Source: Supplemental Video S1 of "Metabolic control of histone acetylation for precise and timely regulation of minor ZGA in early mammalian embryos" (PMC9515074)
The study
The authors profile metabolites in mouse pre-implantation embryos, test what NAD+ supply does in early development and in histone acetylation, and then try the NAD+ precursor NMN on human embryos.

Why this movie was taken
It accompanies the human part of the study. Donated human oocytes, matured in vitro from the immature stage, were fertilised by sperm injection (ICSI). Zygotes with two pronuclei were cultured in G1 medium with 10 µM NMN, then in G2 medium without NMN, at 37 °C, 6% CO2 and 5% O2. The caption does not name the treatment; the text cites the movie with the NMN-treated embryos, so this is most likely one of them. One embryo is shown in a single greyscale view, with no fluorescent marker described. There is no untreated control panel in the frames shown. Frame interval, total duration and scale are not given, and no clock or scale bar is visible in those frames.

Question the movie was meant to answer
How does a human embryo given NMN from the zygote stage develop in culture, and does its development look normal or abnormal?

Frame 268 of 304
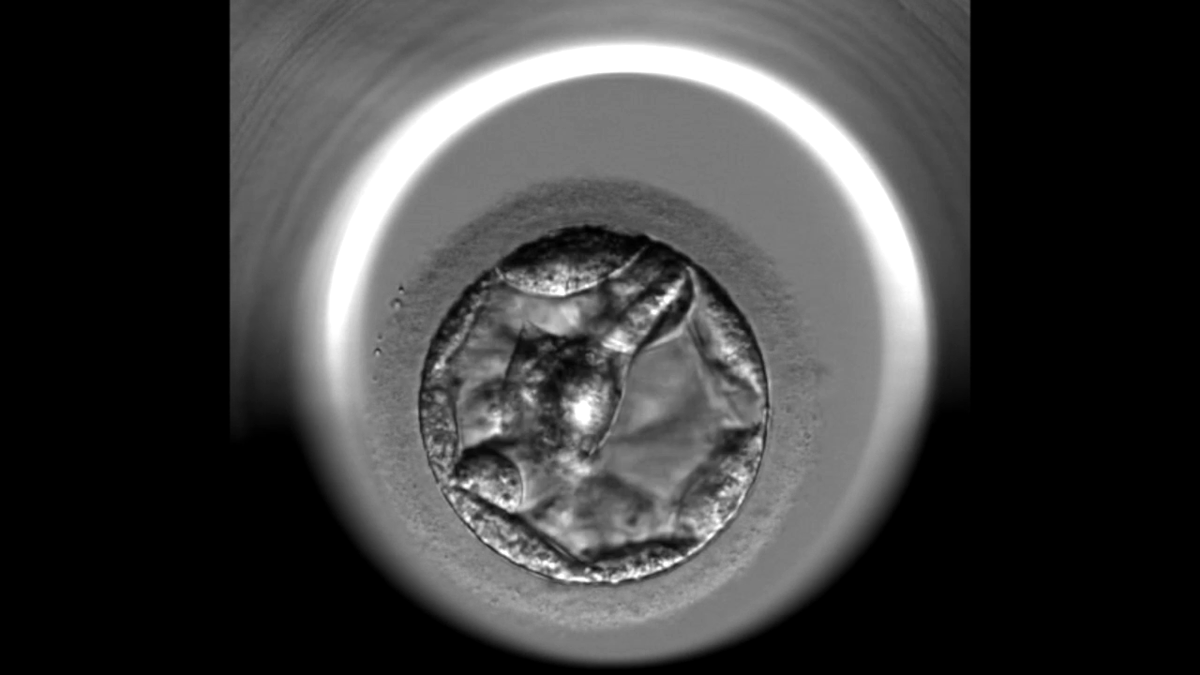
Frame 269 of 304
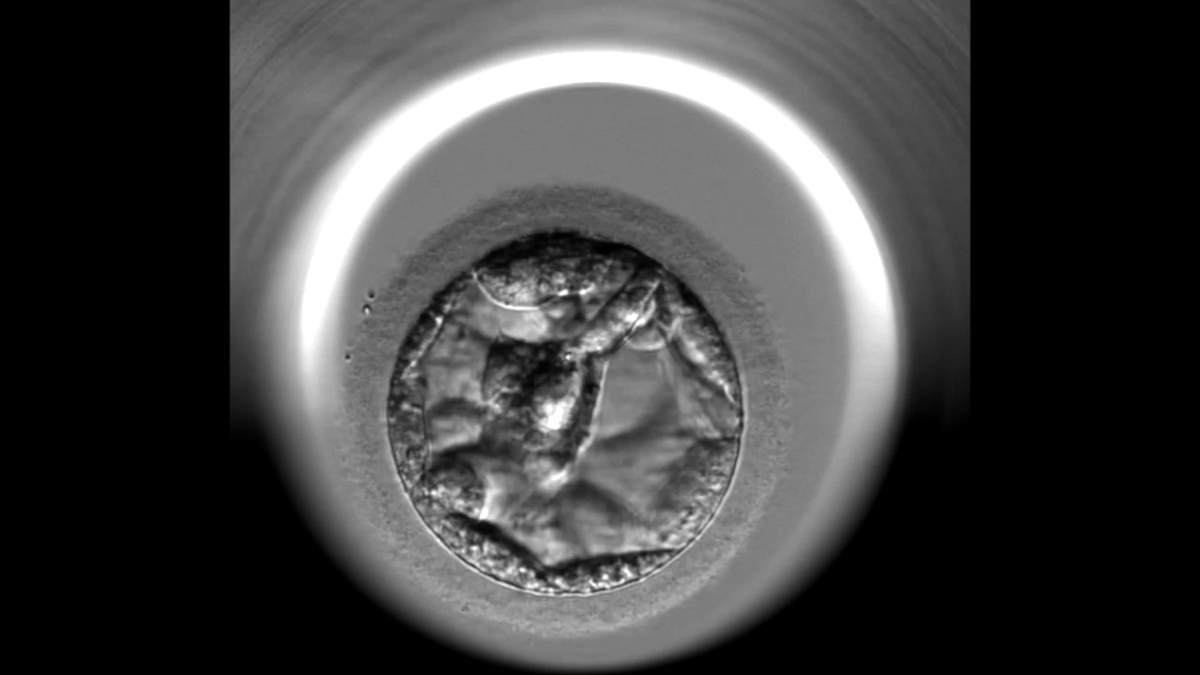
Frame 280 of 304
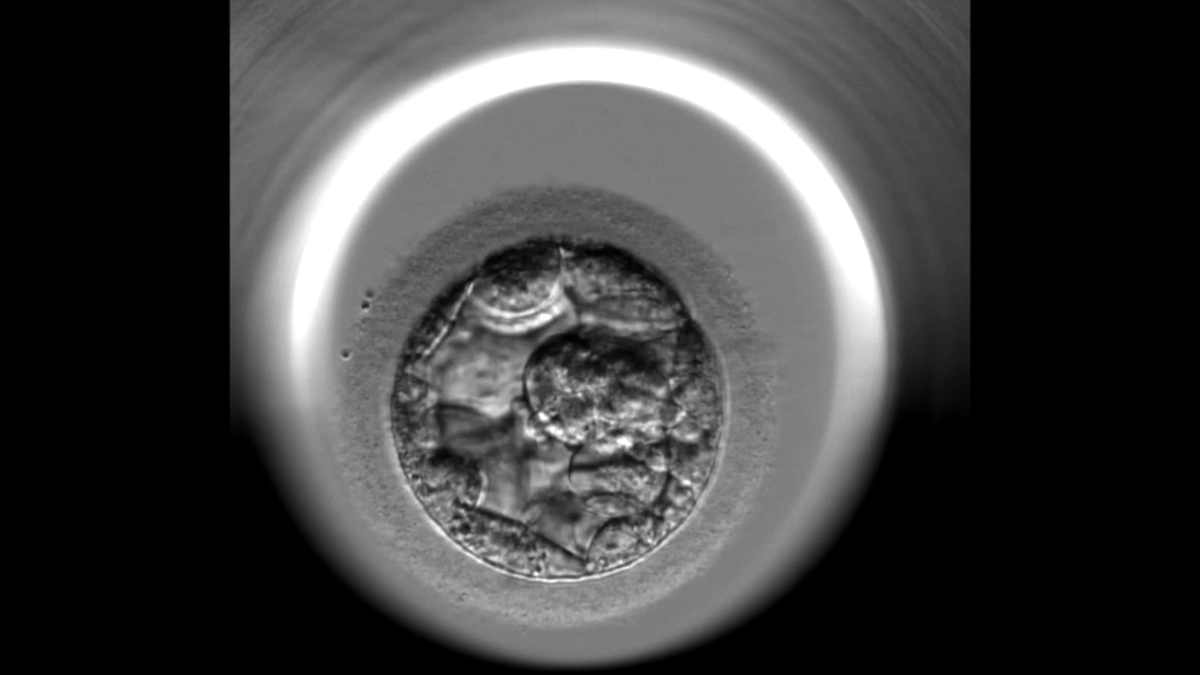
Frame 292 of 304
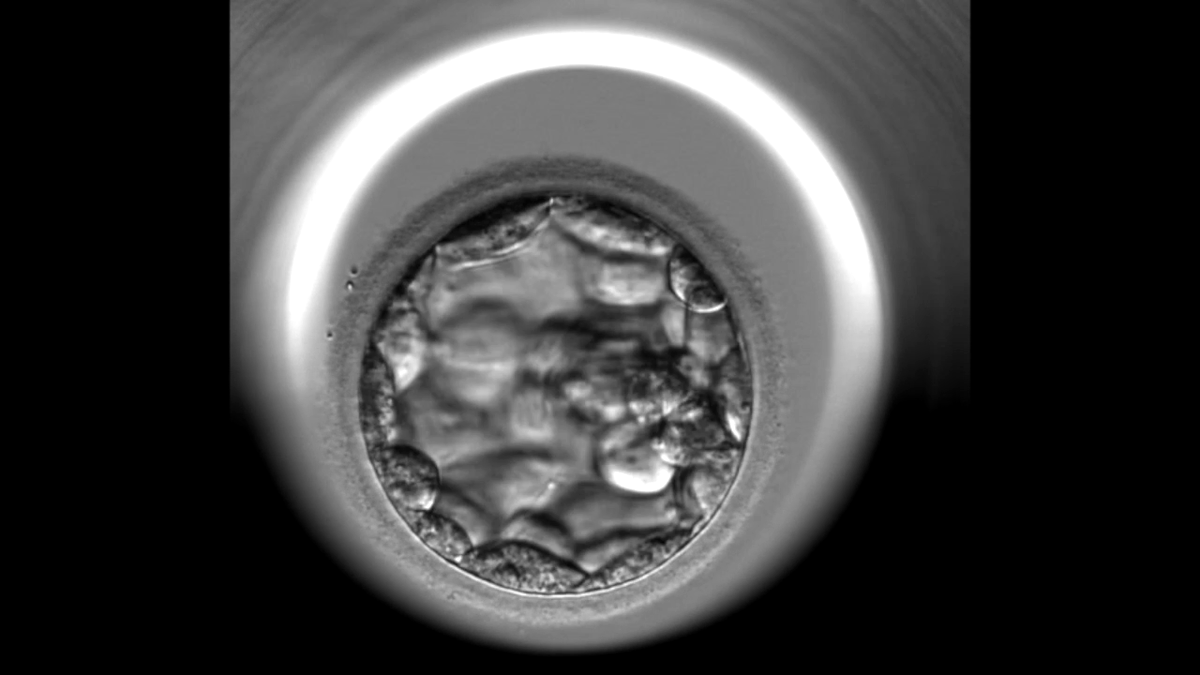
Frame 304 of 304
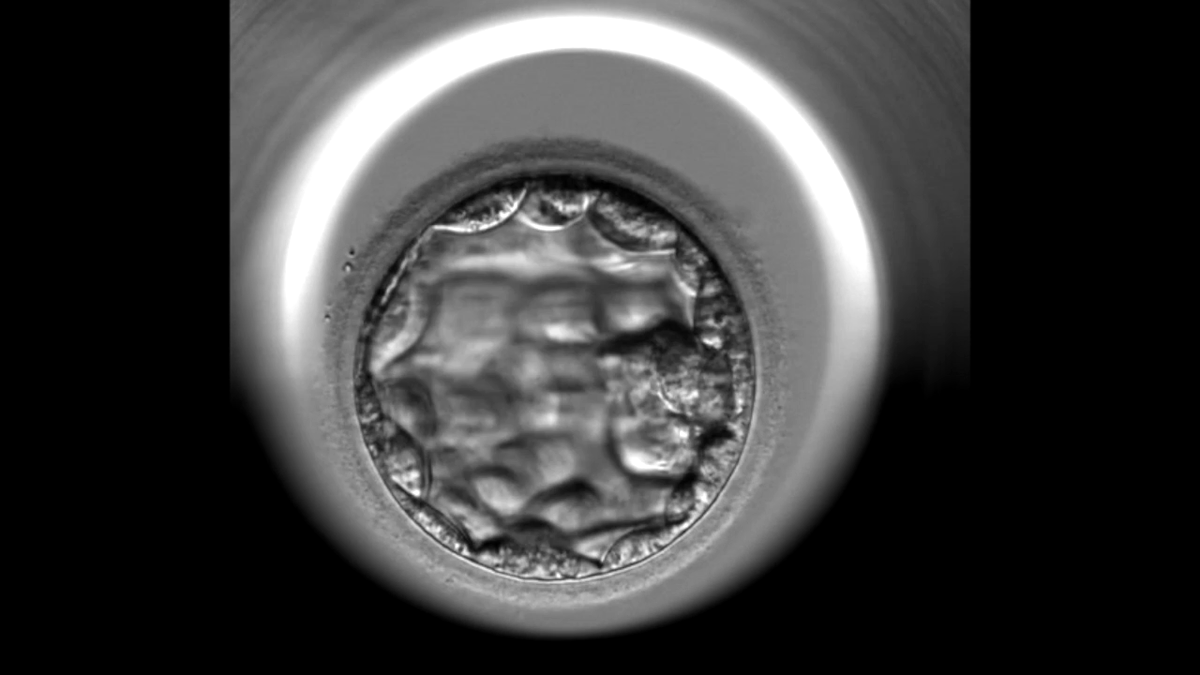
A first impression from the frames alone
Both fluid losses are accompanied by a rounded cell in about the same sector of the trophectoderm. Seen: a smooth rounded outline occupies the upper wall near the first collapse (269-280) and resolves into overlapping outlines. At 295 a single cell bulges inward at nearly the same angle, and two scallops are there at 304. The notes placed rounding before the first loss and alongside the second. Inference: a local lineage may re-enter mitosis and repeatedly weaken the same junctions, or a weak spot may relax locally and let cells round. The background does not predict a repeated site. Two events, one focal plane and rounding elsewhere in the rim mean chance is quite possible, and the first wall buckled beside this cell and not at it.

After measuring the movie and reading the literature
Rounded wall cell at both embryo collapses
In one cultured human blastocyst, a cell at about the same place in the outer wall rounded up just before each of two fluid losses and one of the two clearly split in two, but dividing cells should be common enough in the wall that this repeat is easily chance.

Whether a dividing cell causes these collapses cannot be tested here: there is one embryo, one focal plane, no tracer and no clock. What can be checked is the coincidence, and it is real in 2 of 2 large fluid losses.

The blastocyst's diameter falls from 373.6 to 316.9 px at frames 271-273 and from 423.1 to 362.6 px at 294-297, each close to 38% of volume. In the first event a broad cell near 11-12 o'clock thickens from 266-268, is a smooth sphere by 270, and gives way to two overlapping outlines at 275-280. Fluid falls only at 272. In the second, a cell bounded by stable junctions flattens as the embryo swells (inner face 69.5 px deep at 279, 47.5 at 292), then domes inward to 56.5 px at 294 while the embryo is still growing. It rounds at 296 and is two cells at 297; its neighbour keeps its depth. So one of the two events is clearly a division and the other probably is. Rounding precedes both losses, so it is not merely slackening after the leak.

The larger idea, a recurrent weak spot or a lineage that keeps breaking the same junctions, is poorly supported. In loss 1 the wall first separates some 40 degrees or more away from the rounded cell; in loss 2 it lifts over the cell but also notches elsewhere. The well had been shifted 29 px at frame 269, so handling may have contributed to loss 1. A 3% dip at 264-266 had no rounded cell. At least three other rim sites round up or resolve into more cells during steady inflation, one looking like a division.

From the 2-cell stage I infer about 20 min per frame. The events are then about 7 h apart, too short for one human lineage whose interphase averages about 18 h (PMC7618924). On the same assumptions a rim mitosis falls within a 6-frame window with probability about 0.65-0.77, and repeating the slot is about a 1 in 9 event. Upper-wall cells are also easiest to see.

The passages and figure I examined in the source paper call development normal and show no collapse. Collapse is common in human blastocysts, 37% in a meta-analysis (PMC10546075), and junction rupture under tension is established thinking (PMC13571819). Chan et al. 2019, recalled but not opened, ties collapse to mitosis in mouse. This is at most one human instance compatible with that idea. Chromatin and junction labels with a tracer in more embryos would test it.

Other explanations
1. Mitosis helps open stressed junctions and triggers each leak (about 20% as a real contributor here). For: rounding precedes both falls (2 of 2). Against: in loss 1 the first wall separation is at about +20 to +45 deg at 272 and spreads to about +20 to +100 deg, not at the cell near -20 deg. Retraction need not mark the leak. In loss 2 the wall lifts over the rounded cell but also notches near -115 deg. At least one probable division elsewhere came with no loss.

2. One lineage divides twice and repeatedly weakens its own junctions (about 4%). For: the cell dividing at 297 sits where one of the two 275-280 outlines sat and is followed from 277. Against: 22 frames is about 7 h on the inferred clock, while human mural trophectoderm interphase averages 18.1 +/- 3.8 h. It would revive if the frame interval were much longer.

3. Falling wall tension makes cells round passively. Against as sole cause: rounding starts while diameter is still rising, and event 2 ends in division. It may exaggerate the bulge at 295-296.

4. Handling triggers loss 1. For: a 29 px jump of the whole well at 269. Against: thickening starts at 266-268, and loss 2 has no jump. A contribution to loss 1 is not excluded.

5. Imaging bias. Shading gives upper-wall cells a bright inner edge, so rounding there is easier to see, and one focal plane hides most of the wall. This favours an apparent repeat of the sector.

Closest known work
Nearest opened: PMC7618924 (passages read), live imaging of human blastocysts: mitosis about 51 min, interphase about 18 h, periodic growth and collapse noted. Same: dividing trophectoderm and collapse in human. Differs: the passages do not tie a collapse to a dividing cell or its position. Left as new: only a two-event, one-embryo coincidence of rounding and collapse at one sector.

Nearest idea, NOT opened: Chan et al. 2019 (Nature, mouse). From memory it reports that above a critical tension adhesion cannot be held during mitosis, so trophectoderm ruptures and the blastocyst collapses. Not found in PMC, so a lead only; if as recalled, the mechanism is already known in mouse.

PMC13571819 (passages read): review of junction rupture when tension exceeds adhesion, and burst-heal lumen oscillation. Same: swell-leak-refill. Differs: no mitosis-linked human collapse in passages returned.

PMC10546075 (passages read): spontaneous collapse in 37.0% (2516/6801) of human blastocysts, mechanism called unclear. Differs: no cell-level events in passages read.

PMC11247853 (passages read): multiple collapses and aneuploidy; junction genes and pumps, not mitosis.

PMC12043133 (passages read): mouse; transient Na+ rise before one collapse, an alternative trigger.

PMC6993169, PMC6993166 (not opened, abstracts): collapse and contraction versus outcome.

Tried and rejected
- Splice, drift and rotation as the source: one 29 px stage jump at 269, but junctions keep their angle at 277-295.
- Passive rounding as sole cause: rounding starts before diameter falls.
- Same lineage dividing twice: disfavoured by about 7 h between events against about 18 h interphase; rests on an inferred 20 min frame interval.
- Leak at the rounded cell in event 1: visible separation is at about +20 to +100 deg.
- Segmentations: first clipped, second fragmented, third accepted although it overruns into the zona at 294 and 304 and includes gap at 274.
- Automatic ridge depth is unusable at 256-269 and after 296, so event 1 has no validated depth trace.
- Not run or not possible: leak location, chromatin state, lineage through 272-276, other embryos or untreated controls.
- Literature searches for mitosis-linked collapse returned no open paper that, from titles and openings, reports it directly.

